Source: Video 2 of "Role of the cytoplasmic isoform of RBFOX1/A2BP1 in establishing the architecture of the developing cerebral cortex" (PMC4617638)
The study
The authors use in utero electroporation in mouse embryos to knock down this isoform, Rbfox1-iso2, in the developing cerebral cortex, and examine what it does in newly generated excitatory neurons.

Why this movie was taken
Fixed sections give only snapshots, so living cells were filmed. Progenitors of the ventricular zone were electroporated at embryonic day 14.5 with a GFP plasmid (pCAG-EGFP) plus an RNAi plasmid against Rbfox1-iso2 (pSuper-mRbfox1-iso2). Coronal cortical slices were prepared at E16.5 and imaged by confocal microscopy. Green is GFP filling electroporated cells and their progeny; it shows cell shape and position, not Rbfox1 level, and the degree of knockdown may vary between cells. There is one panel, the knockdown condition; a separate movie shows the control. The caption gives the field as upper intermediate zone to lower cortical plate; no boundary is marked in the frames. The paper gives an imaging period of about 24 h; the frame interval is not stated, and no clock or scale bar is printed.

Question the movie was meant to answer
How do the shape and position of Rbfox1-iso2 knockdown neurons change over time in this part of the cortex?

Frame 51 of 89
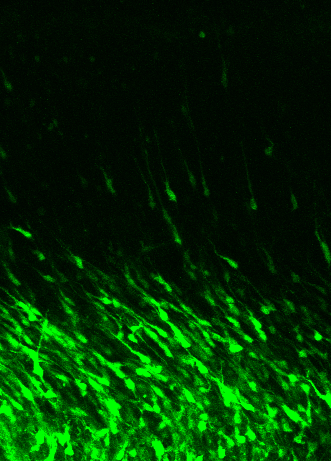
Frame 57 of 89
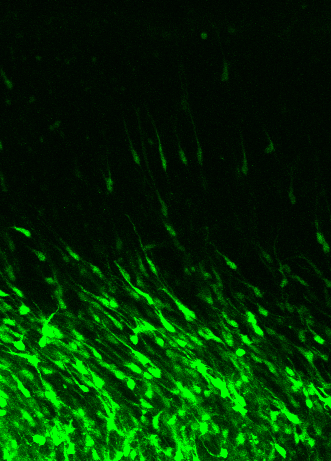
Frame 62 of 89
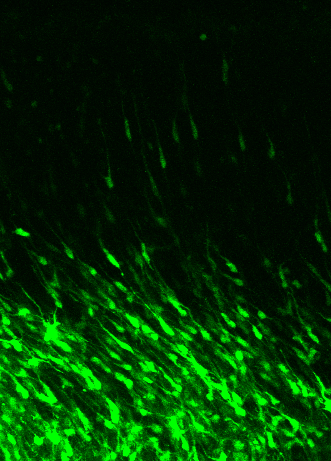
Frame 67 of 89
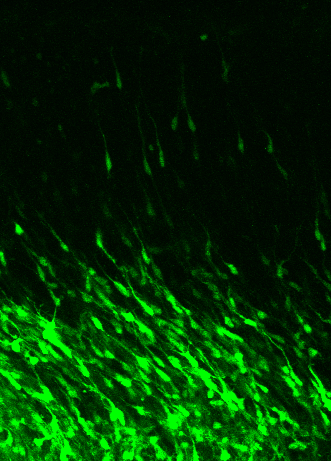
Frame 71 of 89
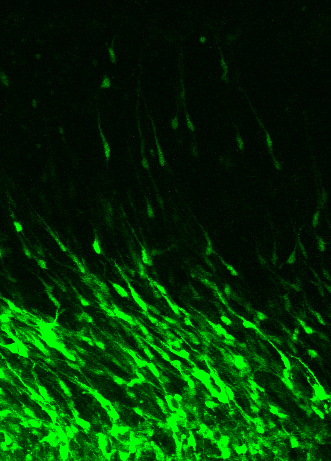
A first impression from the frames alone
A bright cell crosses the radial alignment, becomes star-shaped, then remodels its processes at nearly the same spot. Frames: at 48-53 a process grows obliquely across neighbouring leading processes; at 53-57 a bright body moves along it; by 61-68 the body carries several short prongs and one longer branch. At 81-84 a short sideways process comes and goes at this site, and at 86-89 another straight oblique process grows, pointing roughly as the first did. Inference: the site may hold a persistent non-radial cue or substrate (vessel, axon bundle, differently tilted fibre), or one cell may have gone back to multipolar exploration after a single off-axis step. The cell may also not be an ordinary radially migrating neuron: an early glial precursor or a phagocyte carrying GFP could branch this way, although even filling of fine processes favours intrinsic expression. The repeated direction is the part the earlier notes leave unexplained.

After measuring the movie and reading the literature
Several bright cells mimic one shape-changing neuron
One bright cell does send a process across its neighbours and takes one step along it, but several cells then pile up at that spot, so the later star shape and new processes cannot be assigned to that cell.

Young cortical neurons explore with many processes in the intermediate zone, then become bipolar and climb. The first reader saw one bright knockdown cell cross the aligned stream, turn star-shaped and send out processes again from the same place in the same direction.

The opening is real, once, in one slice. In frames 49-53 a process extends about 35 pixels across its neighbours; a body separates at frame 54 and moves up it. It lies at 73-83° against a local axis of 135-138°, so 52-65° off. Drift and splicing cannot explain it.

The single-cell history cannot be upheld. Two bodies in frame 38 become one object in 39, which sheds a lower body at 48 and leaves another at the fork at 54. The mover then meets a bright cell already there. Another cell joins by frame 62, the clump grows past 500 pixels, then 800, and splits at 82. Bodies are saturated and depth is missing, so the cell growing processes in frames 81-89 is unknown.

Nor is the direction consistently repeated. Of three later processes, one (63-70) matches the first, but ends near a dim radial cell; the next is almost horizontal; the last traces at 44-46°, although several automatic fits gave 67-82°, probably pulled by a dim neighbour. A local cue is therefore neither needed nor excluded.

The control helps only in part. In Video 1, frames 78-89, two cells touch, look like one forked cell and part. This shows how contact can mimic branching. But its mover follows the cortical plate axis, so it is not an off-axis step; only the cell left behind lies across the local axis. I found no off-axis body step in the control, without exhaustive tracking. Off-axis segments, scaled to ridge length, were more frequent in knockdown in the event window and less frequent in the other four. One slice per condition cannot decide whether knockdown matters.

The paper reports stranding after a normal multipolar-bipolar transition; neither its text passages nor any panel of Fig. 2 reports or plots this event. Sideways movement with extending and retracting processes is established multipolar behaviour (PMC4231986). The main rival is a glial progenitor, which can carry the same label and move erratically in such slices (PMC9630450); only markers would tell.

Verdict: seen, one off-axis step followed by a pile-up of cells. Untested, the cell's identity, the cause and any link to knockdown. The behaviour is known in kind.

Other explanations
1. Astrocyte or other glial progenitor (about 12%). For: CAG-GFP labels ventricular zone progeny, and astrocyte progenitors in similar slices move erratically in intermediate zone and cortical plate (PMC9630450). Against: they move fast; here one step, then the site stays put for about 30 frames. Weak, because identity is lost. Untested: no marker.
2. Effect of knockdown (about 8%). For: the step was seen only in knockdown; more off-axis segments in frames 41-60. Against: fewer in the other four windows; off-axis and branched cells in control. Cannot be decided with one slice each.
3. Cell division at frames 52-54 (about 6%). For: one apparent body becomes two. Against: two bodies were already separate in frame 38; no rounded stage seen.
4. Persistent local cue or substrate (about 6%). For: frame 49-53 process and 63-70 branch share a direction, some fits of the last process are at 67-82°, and a neighbour process lies at 58-59° (frames 87-88). Against: the 81-84 process, the traces of the last one at 44-46°, different cells; the 63-70 branch ends near a dim radial cell at about (60,300), which may itself be the contact.
5. GFP-carrying phagocyte (about 2%). Against: evenly filled fine processes. No marker.

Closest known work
Nearest: PMC4231986 (opened at passages), review: multipolar cells in the intermediate zone extend and retract processes in different directions and move sideways, up and down. Same: sideways process and step. What is left as new: only the place, among aligned bipolar cells near the top of the zone, from one case.
PMC9630450 (opened at passages): erratic and vessel-guided astrocyte progenitors in GFP-electroporated slices. Same label and kind of slice; differs in sustained fast motion and marker-proven fate.
PMC4969621 (opened at passages): Rbfox1-iso1 knockdown, stranded bipolar cells, multipolar movement apparently normal; no off-axis step described.
PMC4682034 (not opened, abstract only): multipolar migration with random direction versus locomotion.

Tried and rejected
Drift: about 4 px leftward and under 1 px vertical in the left window over frames 48-53, too small to make a 35-px process. Splices or repeats: none. Intensity to separate cells: rejected, bodies saturate. Off-axis ridge count as a knockdown test: the detector finds the known frame-52 and frame-88 processes, but results are mixed across windows, so no conclusion. Arc search for the last process: captured by a dim neighbour in frames 85-86. Kymographs: body fills the first axis from about frame 52, cannot separate cells. My first reading that the control shows the same off-axis step: withdrawn after a check. Searches for a bipolar-to-multipolar return in normal neurons: no exact match.

